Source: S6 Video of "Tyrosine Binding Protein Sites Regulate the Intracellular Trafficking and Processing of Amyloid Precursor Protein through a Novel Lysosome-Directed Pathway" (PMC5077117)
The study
The authors use a photo-activatable tag and live confocal imaging to follow amyloid precursor protein (APP) from the Golgi in SN56 cells, a mouse septal neuron x neuroblastoma hybrid line, and test how mutations in its cytoplasmic tail and drugs acting on protein kinase C affect its transport.

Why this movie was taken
It films APP carrying S711E, a change that mimics phosphorylation of serine 711. Cells express a shortened APP (last 112 amino acids) S711E-paGFP (green, dim until activated by 405 nm light), LAMP1-mRFP (red, lysosomes) and GalT-CFP (blue, Golgi). White circles mark the initial photo-activation sites on the Golgi. Activation alternates with imaging for 15 min (green word 'Photo-activating'), then cells are chased with an image every 30 s. Single panel, cropped around the Golgi; optical section 1 µm, 37°C. The printed clock runs from 0 to about 1 h 4 min over 119 frames. Scale bar 5 µm.

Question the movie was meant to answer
Where does S711E APP activated in the Golgi go over time, and does it overlap with the lysosome marker?

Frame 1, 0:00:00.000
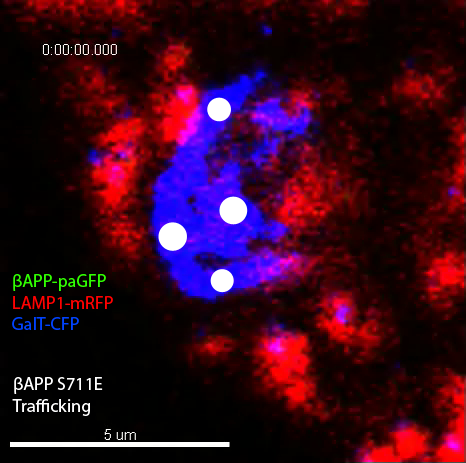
The Golgi here is loaded with APP that cannot yet be seen, because the paGFP on its tail is still dark. APP is a membrane protein that matures in the Golgi, then leaves the trans-Golgi in carriers bound for the cell surface, endosomes or lysosomes. Adaptor proteins make that choice by reading short motifs in its cytoplasmic tail. Serine 711 lies in such a tyrosine-based motif (YTSI) and can be phosphorylated by protein kinase C; glutamate at this position imitates the negative charge permanently, so the movie asks where "phosphorylated" APP is sent. The shortened APP keeps the tail, and activating it only in the Golgi should separate outgoing protein from older pools.

At time zero, GalT marks a compact, curved Golgi ribbon about 5 µm long, with four activation sites placed on it. LAMP1 compartments, late endosomes and lysosomes, cluster around it, some pressed against its edge, so newly exported cargo would have only a micron or so to travel. No clear paGFP signal is present in either organelle, giving a clean baseline. GalT and LAMP1 already overlap at some borders, probably through close apposition within the 1 µm section or LAMP1 in transit, so APP there will be hard to assign.

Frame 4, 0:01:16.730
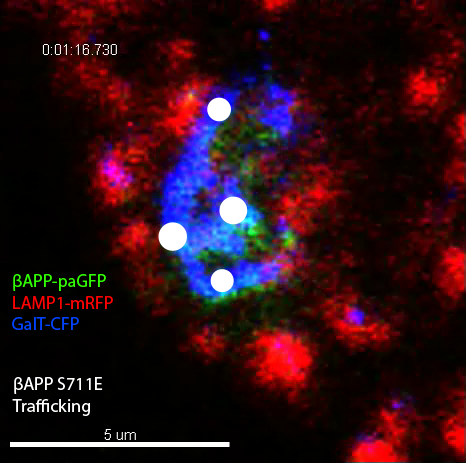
Activated APP-S711E is now accumulating in the Golgi and spreading through it. Within the first 25 s, paGFP signal appears over the GalT ribbon, including stretches between the activation sites, and it strengthens by 1:16, most clearly beside the central site and along the ribbon's lower edge. Such quick spread fits lateral diffusion through connected cisternae, although light scattered from the sites could also activate some neighbouring APP.

Fainter paGFP also lies just outside GalT, in the hollow of the ribbon and below it. This may be APP in trans-Golgi membranes poor in GalT or in early carriers. Its appearance almost at once, however, also allows for APP activated directly in nearby endosomes or ER, since the ribbon is shifting relative to the fixed sites and its outer edge now runs through one of them.

The large LAMP1 compartments remain mostly free of paGFP. One small spot at the Golgi–LAMP1 border is too isolated to call delivery.

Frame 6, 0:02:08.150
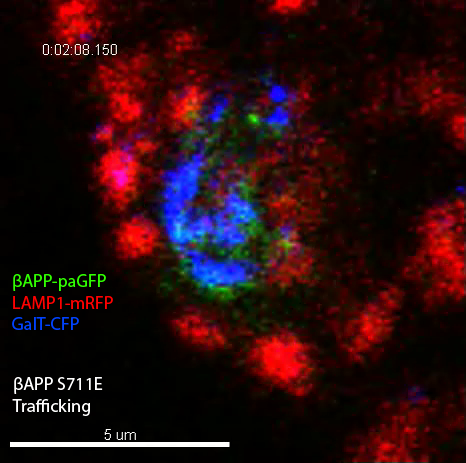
Activated APP-S711E is concentrating into discrete membrane domains around the Golgi, and some may already be reaching LAMP1 compartments. At 1:42 paGFP brightens beside the central GalT mass and along the ribbon's lower edge, and compact GalT-poor patches appear in the hollow. These are probably trans-Golgi exit domains or forming carriers; one small spot remains at 2:08 between upper GalT fragments, but no departure can be followed.

The Golgi–LAMP1 border spot I set aside as isolated persists through 2:08, though weaker, and the LAMP1 body against the upper ribbon keeps a paGFP overlap too. Such persistence makes early delivery more plausible, although docking nearby or direct activation close to a site would look the same. Most LAMP1 bodies remain free of APP.

By 2:08 paGFP has dimmed even though activation continues, while the GalT ribbon has thinned and its upper arm has broken up. The paired loss suggests the Golgi moved within the thin section, so it cannot be read as rapid export.

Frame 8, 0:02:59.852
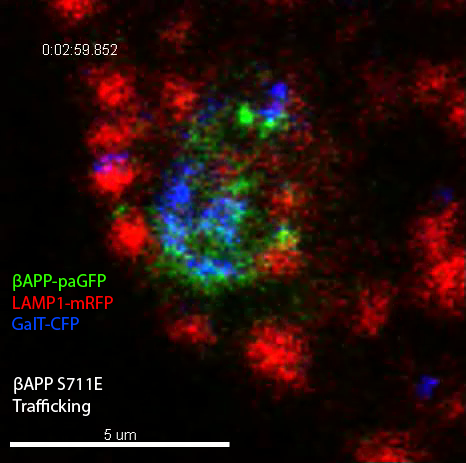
Activated APP-S711E is building up again, both within the Golgi and in compact GalT-poor carriers or exit domains around it. By 2:59 paGFP mixes more fully with GalT in the central mass and lower ribbon. The spot between the upper GalT fragments has persisted for about 50 s and grown brighter, so it is probably a real APP-rich compartment, with more signal now beside the neighbouring fragment. Another bright spot, on the edge of the central mass at 2:34, is only a diffuse patch by 2:59; it may have left, dispersed or moved out of the section.

Contacts with LAMP1 differ. The overlap at the inner Golgi–LAMP1 border has strengthened, favouring delivery or stable docking there. On the opposite side, a small paGFP spot overlapped a LAMP1 body at 2:34 but lies just outside it at 2:59, more like brief contact than fusion. The overlap at the upper LAMP1 body has faded, weakening my case for delivery there. GalT keeps dimming while paGFP rises, so focus alone no longer explains its loss; CFP bleaching could contribute.

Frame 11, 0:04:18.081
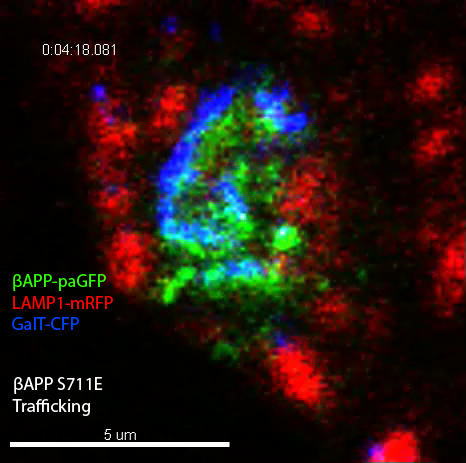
Activated APP-S711E now occupies a domain of the Golgi that only partly coincides with GalT. At 4:18 GalT sharpens into a long, continuous arc, with paGFP lining its concave side and mixing with GalT in the lower ribbon. GalT marks trans cisternae, so the offset APP is probably in the trans-Golgi network, though early endosomes could also lie there. All three markers change pattern together at this moment, with different LAMP1 bodies in view, so the focal plane has shifted. GalT regains only about half of its starting signal and LAMP1 has declined steadily, so bleaching probably adds to the earlier loss. The higher paGFP mixes continued activation with newly sampled membrane.

Below the ribbon, a short, elongated APP-rich, GalT-poor element resembles a tubular carrier or exit domain, but no departure is seen.

The inner-border compartment has grown brighter since 3:25 but has lost most of its LAMP1 overlap; its core instead suggests some GalT. That weakens delivery there and favours a Golgi-derived or endosomal compartment beside a lysosome. Most LAMP1 bodies still lack APP.

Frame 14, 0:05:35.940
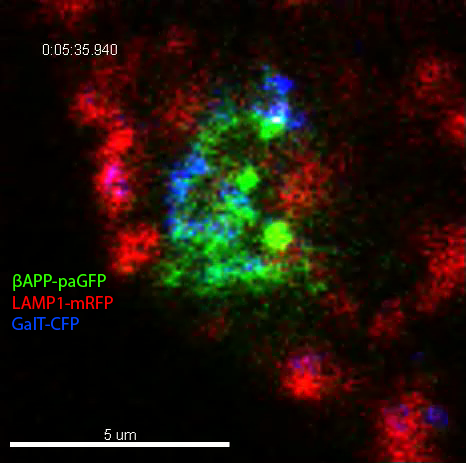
Activated APP-S711E is gathering into a few rounded, GalT-free compartments in the Golgi's hollow, probably carriers or endosomes fed from the trans-Golgi. Beside the central mass, diffuse paGFP condenses into a distinct spot by 5:09 and is brighter at 5:35. Another APP-rich patch beneath the upper GalT fragment looks like a short tubule at 5:09, then a compact body still touching GalT, so it has not clearly detached.

The inner-border compartment needs rereading: its GalT shifts to one edge and disappears by 5:35, while a modest LAMP1 overlap returns throughout. This revives an endosome or lysosome receiving APP, with the GalT probably an adjoining Golgi element, although overlap within the section cannot prove fusion.

The elongated element below the ribbon becomes one spot beside a LAMP1 body at 4:44, stays there at 5:09, then is lost; that LAMP1 body gains no clear paGFP, so delivery is unsupported. The GalT arc and the APP lining it fade together, more consistent with a focal shift than export.

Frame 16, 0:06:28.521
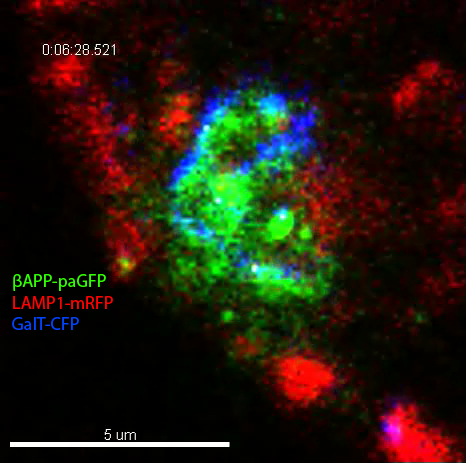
Activated APP-S711E keeps loading the Golgi, and small APP-rich elements now appear beyond it, as expected for carriers leaving or endosomes receiving cargo. The rounded compartments in the hollow persist through 6:01. By 6:28 the GalT arc reappears along both arms with stronger paGFP inside it, and a broad APP patch replaces the hollow's spot beside the central mass. Because GalT returns so abruptly, this is probably another focal shift, not compartments merging back.

Below the ribbon, a small GalT-free spot is visible at 6:01, and one lies about 0.6 µm away at 6:28; this could be one moving carrier or two different ones.

The inner-border compartment loses its LAMP1 overlap and regains GalT on one edge. This repeated swapping suggests neighbouring organelles entering the section, so I withdraw the overlap as evidence of delivery. A small new paGFP–LAMP1 overlap, in a LAMP1 body across from the lower ribbon, is a candidate delivery but seen only once; the largest LAMP1 bodies still lack APP.

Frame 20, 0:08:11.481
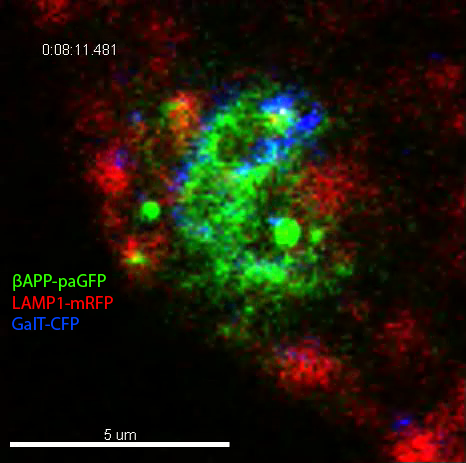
Activated APP-S711E now also collects in a rounded compartment outside the Golgi, and paGFP is recurring in two LAMP1 bodies. The new compartment is a faint patch between the ribbon and neighbouring LAMP1 bodies at 7:19, condenses by 7:45 and is a bright sphere about 0.45 µm wide at 8:11. It lacks GalT and LAMP1, so it is probably a large carrier or an endosome filling with APP; because no track from the Golgi is visible, it may instead have drifted into the section.

The candidate delivery I had seen only once gains support: paGFP overlaps that LAMP1 body in every frame, strongest at 7:19, though its strength fluctuates. The LAMP1 body by the upper arm also gains paGFP, but by 8:11 much of it sits at the edge, which suits docking as well as fusion.

The inner-border compartment rounds up to about 0.6 µm, with GalT only at its margin, supporting a separate organelle beside Golgi membrane. The broad APP patch disperses as the GalT arc weakens, so focus may contribute.

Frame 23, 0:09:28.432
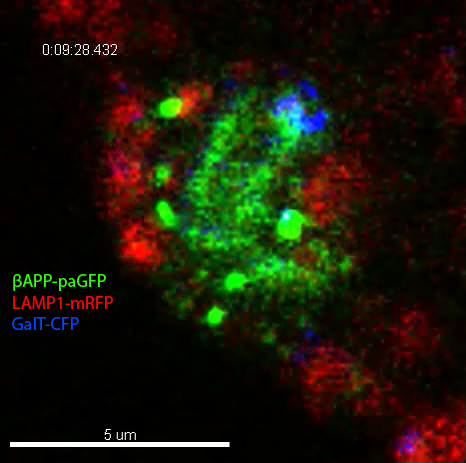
The Golgi region is now populating its surroundings with bright, GalT-poor APP carriers or endosomes, and one of them seems to be remodelling. The sphere between the ribbon and the LAMP1 bodies shifts about 0.5 µm by 8:37, stretches to roughly 1 µm at 9:03, and by 9:28 two APP elements lie there, one bright and elongated, one fainter. Fission of a tubule would fit, although a second carrier could have entered the section. Two more APP bodies appear at and just beyond the lower end of the ribbon; the nearer is already visible at 9:03 against Golgi-associated APP, so it is probably an exit domain or forming carrier.

Delivery to LAMP1 remains unproven. At the upper body, APP condenses into a compact oval with only slight overlap, favouring docking. The lower candidate loses most of its paGFP by 9:28, weakening my case for delivery there. The inner-border compartment persists with its GalT cap, while its small neighbour comes to touch it at 9:03, possibly fusing.

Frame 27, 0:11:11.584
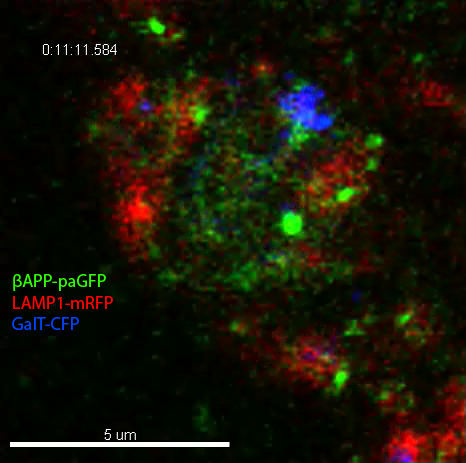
APP-S711E carriers or endosomes around the Golgi are turning over within tens of seconds, while the compartment at the inner Golgi border stays put. Two APP bodies beside the LAMP1 chain and others below the ribbon are still present at 9:54. They change position by 10:20, and most are gone by 10:45, too quickly to tell travel from exchange through the section.

At the upper LAMP1 body, the compact APP oval overlaps LAMP1 at 9:54, then breaks into weaker paGFP that is mixed with LAMP1 through 10:45. Fusion or transfer is therefore more plausible than my docking-only reading, although overlap still cannot prove it.

At 11:11, paGFP falls abruptly across the Golgi while small APP bodies appear farther out, several on or beside LAMP1 compartments. GalT and LAMP1 keep their patterns, and paGFP background outside the cell rises about three- to fourfold, so only the paGFP image has changed, perhaps by sampling another depth. This is neither measured export nor a shift of the whole section, and APP–LAMP1 overlap at this moment cannot be trusted. The inner-border compartment is still there, and its smaller appearance probably has the same cause.

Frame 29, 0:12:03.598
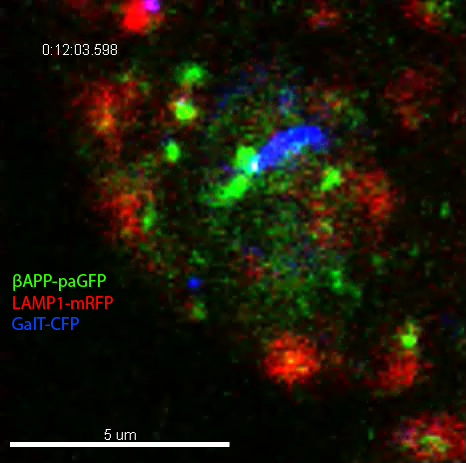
The APP-S711E rebound across the Golgi at 11:37, with GalT and LAMP1 unchanged, confirms that the fall at 11:11 was not export. Signal refills the ribbon's interior and merges with GalT in the compact patch, while the inner-border compartment returns to its earlier width of about 0.7 µm and two other bright bodies lie nearby.

By 12:03 a different slice through the Golgi is in view, since all three markers change together. GalT forms a short bar, and APP-rich, GalT-poor membrane extends about 1.3 µm from one end in two lobes, meeting GalT at a small overlap. This probably represents trans-Golgi membrane or a tubular exit domain, though no lobe is seen detaching.

The paGFP background outside the cell is raised again at 12:03, as it was at 11:11, so APP may be shown at a slightly different depth from the other markers. The inner-border compartment is missing from its site in this image, which therefore does not show that it moved away. Several compact APP bodies lie between Golgi and LAMP1 compartments; one sits at the edge of a LAMP1 body, and another LAMP1 body, far from the Golgi, surrounds central paGFP. For the same reason neither is evidence of uptake.

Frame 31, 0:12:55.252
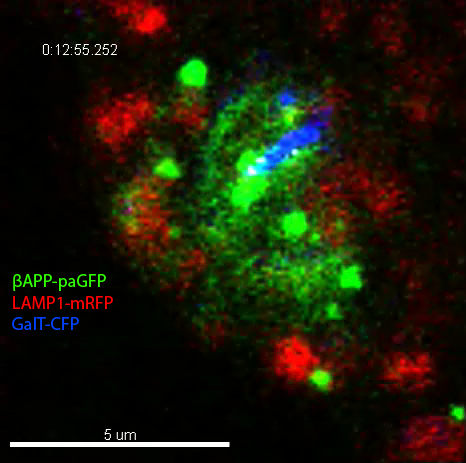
Activated APP-S711E is back to the level it held around the Golgi before the disturbed images, and much of it lies in GalT-poor membranes. The GalT bar keeps its place from 12:03 to 12:55, yet total paGFP at 12:55 is about the same as at 6:54, so most of the rise since 12:03 is recovery of the paGFP image as its background returns to normal. Activation now seems to be roughly balanced by export, loss or bleaching. Both APP lobes stay attached to the bar's end, the lower one thickening, while paGFP lines more of the bar's edge. That favours a stable trans-Golgi domain over a tubule about to detach. A fine paGFP haze spreads through the surrounding area, perhaps small unresolved carriers, obliquely cut Golgi membrane or ER.

The inner-border compartment is visible again at its old site from 12:29, so it probably never left. Several other APP bodies look rounded, about 0.5–0.65 µm across; their size suggests endosomes or large carriers, though none is seen leaving the Golgi.

The distant LAMP1 body shows no central paGFP now, so uptake there is not supported. An APP spot sits at the edge of the lower LAMP1 body, consistent with docking, and most LAMP1 signal remains separate.

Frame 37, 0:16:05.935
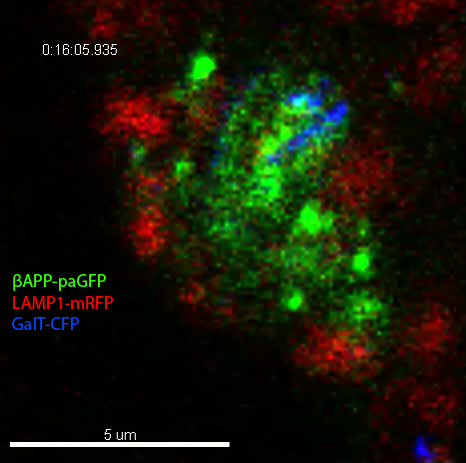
The experiment is probably now in the chase, because frame spacing lengthens to 35 s after 13:46 and paGFP soon begins a steady decline, so the Golgi would be losing activated APP-S711E without being reloaded. Bright APP stays at the end of the GalT bar through 14:56, supporting a stable trans-Golgi domain. By 16:05 it has loosened into a dimmer chain along the bar. The bar thins and breaks up too, so export and focal shift cannot yet be separated.

The largest APP body outside the Golgi stays beside its LAMP1 neighbour throughout, more like an endosome than a carrier in transit. A smaller one stretches into two lobes at 13:20, then compacts and fades, as a tubulating endosome might. The inner-border compartment is lost from view from 14:21 to 15:30, but a bright body is back at its site by 16:05, probably the same one.

At the lower LAMP1 body, the docked APP spot moves inward to overlap LAMP1 at 13:46 and is gone by 14:21. This is the best fusion candidate so far, but the LAMP1 body changes shape simultaneously and gains no lasting paGFP, so exit from the section remains possible. Most LAMP1 is still separate.

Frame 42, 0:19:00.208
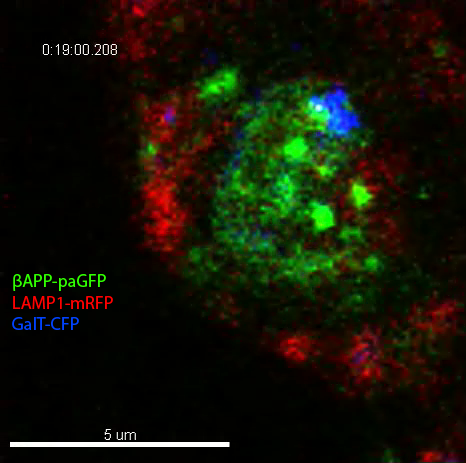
Early in the chase, activated APP-S711E is held mainly in a few long-lived compartments and a diffuse membrane pool, with only a small part still on GalT membrane. The GalT bar is replaced by a compact patch by 16:40, and the APP chain along it disperses. Because GalT changes too, that loss is not clean export. The patch then stays fairly stable, with APP at one corner, probably a remaining exit domain. The surrounding haze forms a rounded area with faint GalT along one edge, suggesting an obliquely cut Golgi sheet, though ER remains possible.

The APP body at the end of the LAMP1 chain extends a tail at 17:15, has a separate spot beside it at 17:50 and a tail again at 18:25, as a tubulating endosome might. The bright body beside the Golgi persists throughout at the site of the inner-border compartment, so that compartment is probably a long-lived, LAMP1-poor endosome.

Two APP spots in the LAMP1 chain blur and fade by 18:25, while a large body contacting the lower LAMP1 compartment is bright only at 17:15. Neither leaves lasting paGFP in LAMP1, so stable accumulation there remains unsupported.

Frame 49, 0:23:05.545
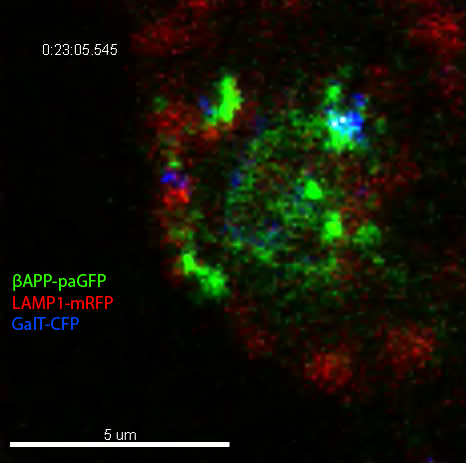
About eight minutes into the probable chase, activated APP-S711E is thinning from the diffuse membrane pool while staying bright in compact, mostly GalT-poor compartments. By 23:05 the haze is weaker, yet the faint GalT along its edge remains, which fits gradual export from an obliquely cut Golgi sheet better than focus alone; paGFP bleaching could contribute.

The Golgi patch is not emptying. Its APP overlap broadens from one corner, and a small APP-rich projection is present from 21:55, probably an exit domain or an adjoining carrier.

At the lower end of the LAMP1 chain, an APP body is present by 21:55, stays there, and stretches to about 1.3 µm in two lobes by 23:05, as a tubulating endosome or two touching carriers might. The upper body weakens at 21:55, partly overlaps LAMP1 at 22:30, then elongates largely clear of it. That suggests transient contact rather than lasting delivery. The lower LAMP1 bodies gain no durable paGFP.

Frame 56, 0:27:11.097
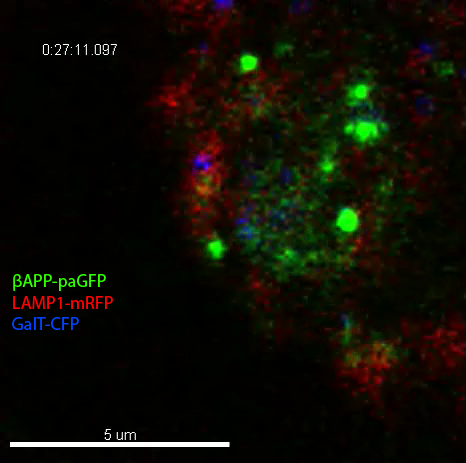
Activated APP-S711E is separating from GalT membrane and gathering into a few bright, rounded compartments, with weak signs of arrival in LAMP1 bodies. In the Golgi patch, APP overlaps GalT until 24:15, then concentrates on one side by 25:25. By 27:11 two APP bodies flank a faint GalT remnant. Cargo sorting into exit domains or carriers fits, though the GalT loss could reflect Golgi movement out of the section. The surrounding APP haze keeps thinning.

The inner-border compartment, still present opposite the LAMP1 chain, rounds to about 0.5 µm. It has kept its place beside the Golgi with only brief dimming since the early chase and stays poor in LAMP1, so APP is probably being held in an endosome rather than passed to a lysosome. The two-lobed body resolves into two spots at 23:40; a single large sphere lies there at 24:15, with an elongated body nearby. Touching carriers that later fuse now seem as likely as my tubulating endosome.

Weak paGFP mixes with a LAMP1 body in the chain from 26:00 and with a lower one from 26:35. Both persist to 27:11, making low-level delivery plausible, but the brightest APP still lies outside LAMP1.

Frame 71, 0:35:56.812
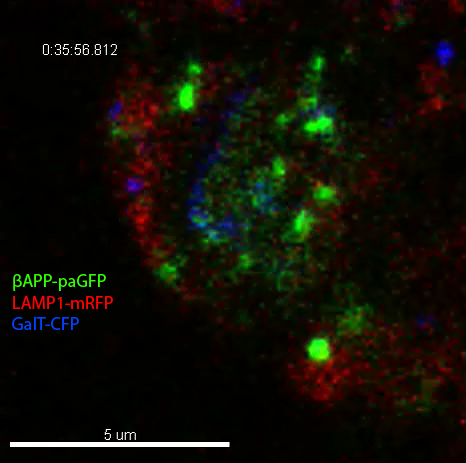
About twenty minutes into the probable chase, activated APP-S711E remains in the Golgi, while one bright APP compartment has settled against a lower LAMP1 body. Weak, patchy paGFP marks that body's edge until 31:16; a sphere about 0.4–0.5 µm wide is there from 31:51 and stays through 35:56, with some LAMP1 overlap. Minutes-long contact favours stable docking or partial fusion over a passing carrier, though paGFP has not spread through the LAMP1 body. In the LAMP1 chain, the weak overlap fluctuates and is mostly gone by 35:56, so lasting delivery there is not supported.

A new focal plane is in view from 31:16, when the LAMP1 and paGFP patterns change together. The Golgi patch regains strong GalT with overlapping APP from 31:51, so its earlier GalT loss was probably movement out of the section. APP then concentrates on one side, with a short chain of APP elements beyond it, suggesting an exit domain. GalT also returns as an arc edging the APP haze, strengthening the obliquely cut Golgi interpretation; since the haze brightens at 31:16, its earlier thinning was partly focal. The inner-border compartment stays bright until 30:41 and disappears with that same change, so its fate is unknown.

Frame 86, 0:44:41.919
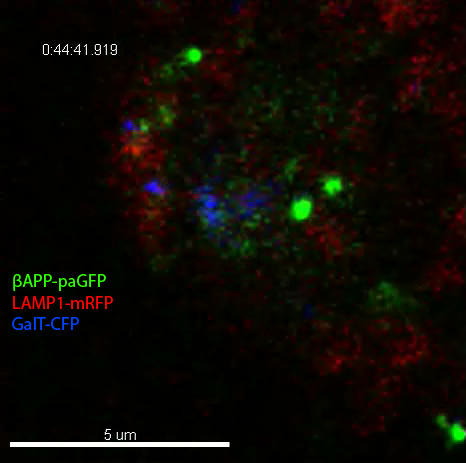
About half an hour into the probable chase, activated APP-S711E has largely left the Golgi region, and what remains is held mainly in a few long-lived, GalT-free compartments. From 38:51 to 44:41 the lower GalT patch keeps roughly its shape while paGFP around it thins, supporting gradual export. Bleaching could contribute, but the bright APP bodies do not fade alongside it. The other GalT patch disappears with its APP, so its loss may be focal.

Two spheres about 0.5 µm wide beside the Golgi and another above the LAMP1 chain persist from 38:51 to 44:41. They dim or vanish from 42:56 to 44:06, but GalT and LAMP1 do not change then and paGFP background outside the cell rises, so only the paGFP image was disturbed and the spheres return intact. Their stability suggests endosomes rather than carriers in transit. Another APP body, about 7 µm from the Golgi, is bright by 44:41, but its origin is untracked.

The sphere docked on the lower LAMP1 body is last seen at 36:31. The patchy overlap at 37:06 falls in a similar disturbed stretch, which lasts to 38:17, and by 38:51 the sphere is gone. How it left is therefore unseen, but LAMP1 there retains little paGFP, weakening my stable-docking reading. Weak overlap in the LAMP1 chain at 44:41 permits only minor delivery.

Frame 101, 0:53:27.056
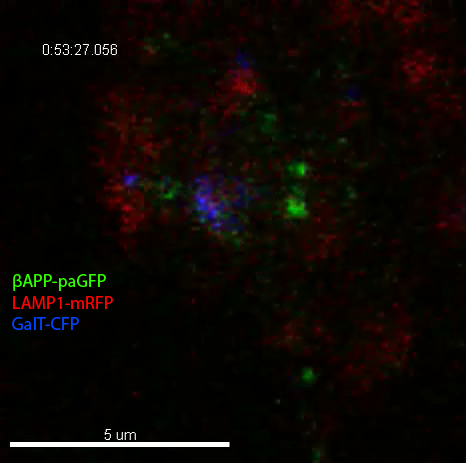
Nearly forty minutes into the probable chase, the Golgi patch still holds GalT but retains little activated APP-S711E, and the bright APP compartments are now fading too. GalT keeps much the same shape through 53:27 while the surrounding APP haze thins further, as expected after export. However, the two spheres beside the Golgi are clearly dimmer by 53:27, so my argument that bright bodies escape fading no longer excludes bleaching. APP is also not visibly gathering elsewhere in the section, so loss of the tag is possible too: γ-secretase cleavage of APP is known to release the paGFP-bearing tail (PMC4237969).

The spheres draw together until they touch at 48:46, then lie apart again at 52:16, which resembles transient endosome contact rather than fusion. Both are missing at 50:31, when paGFP background outside the cell rises but GalT and LAMP1 do not change; they are back at 51:06, so only the paGFP image was disturbed. The body above the LAMP1 chain elongates and dims through 48:46, perhaps by tubulating, and is lost by 53:27.

LAMP1 bodies show no matching gain. Scattered overlap in the chain is short-lived, and the two APP spots by the lower bodies at 50:31 belong to the disturbed image, so they are not evidence of contact. Lasting lysosomal accumulation remains unsupported, although degradation or acid quenching of internalised paGFP could hide some delivery.

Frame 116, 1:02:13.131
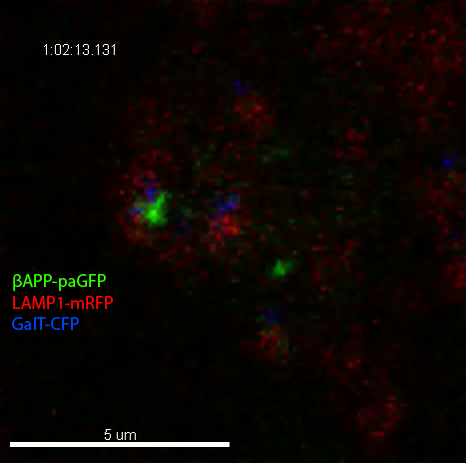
Remaining APP-S711E gathers into one bright compartment wedged between a small GalT element and the LAMP1 chain. Faint paGFP there resolves into two spots at 54:36 and a single compact body by 55:47, which suggests fusion of two endosomes or carriers. The merger itself is not seen, because the paGFP image at 55:11 is disturbed, and movement into the section could contribute. Its brightening during the probable chase cannot reflect new Golgi loading by light, and argues against bleaching alone for the earlier fading.

The compartment stays for about six minutes. GalT caps it, overlaps it at 59:17, then shifts around its edge, while LAMP1 touches its other side. An endosome in contact with both organelles, or an exit domain on a Golgi fragment, would fit. APP returning from endosomes to Golgi membrane is a further possibility, since in other cells the same phosphomimetic change increases retromer-dependent retrieval (PMC2994555). By 1:02:13 it is irregular and dimmer, but LAMP1 takes up little of its paGFP, so lysosomal delivery remains unsupported.

The main GalT patch shrinks beside LAMP1 with almost no APP left. The paired spheres are lost by 55:47; the body near there from 59:17 may be one returning.

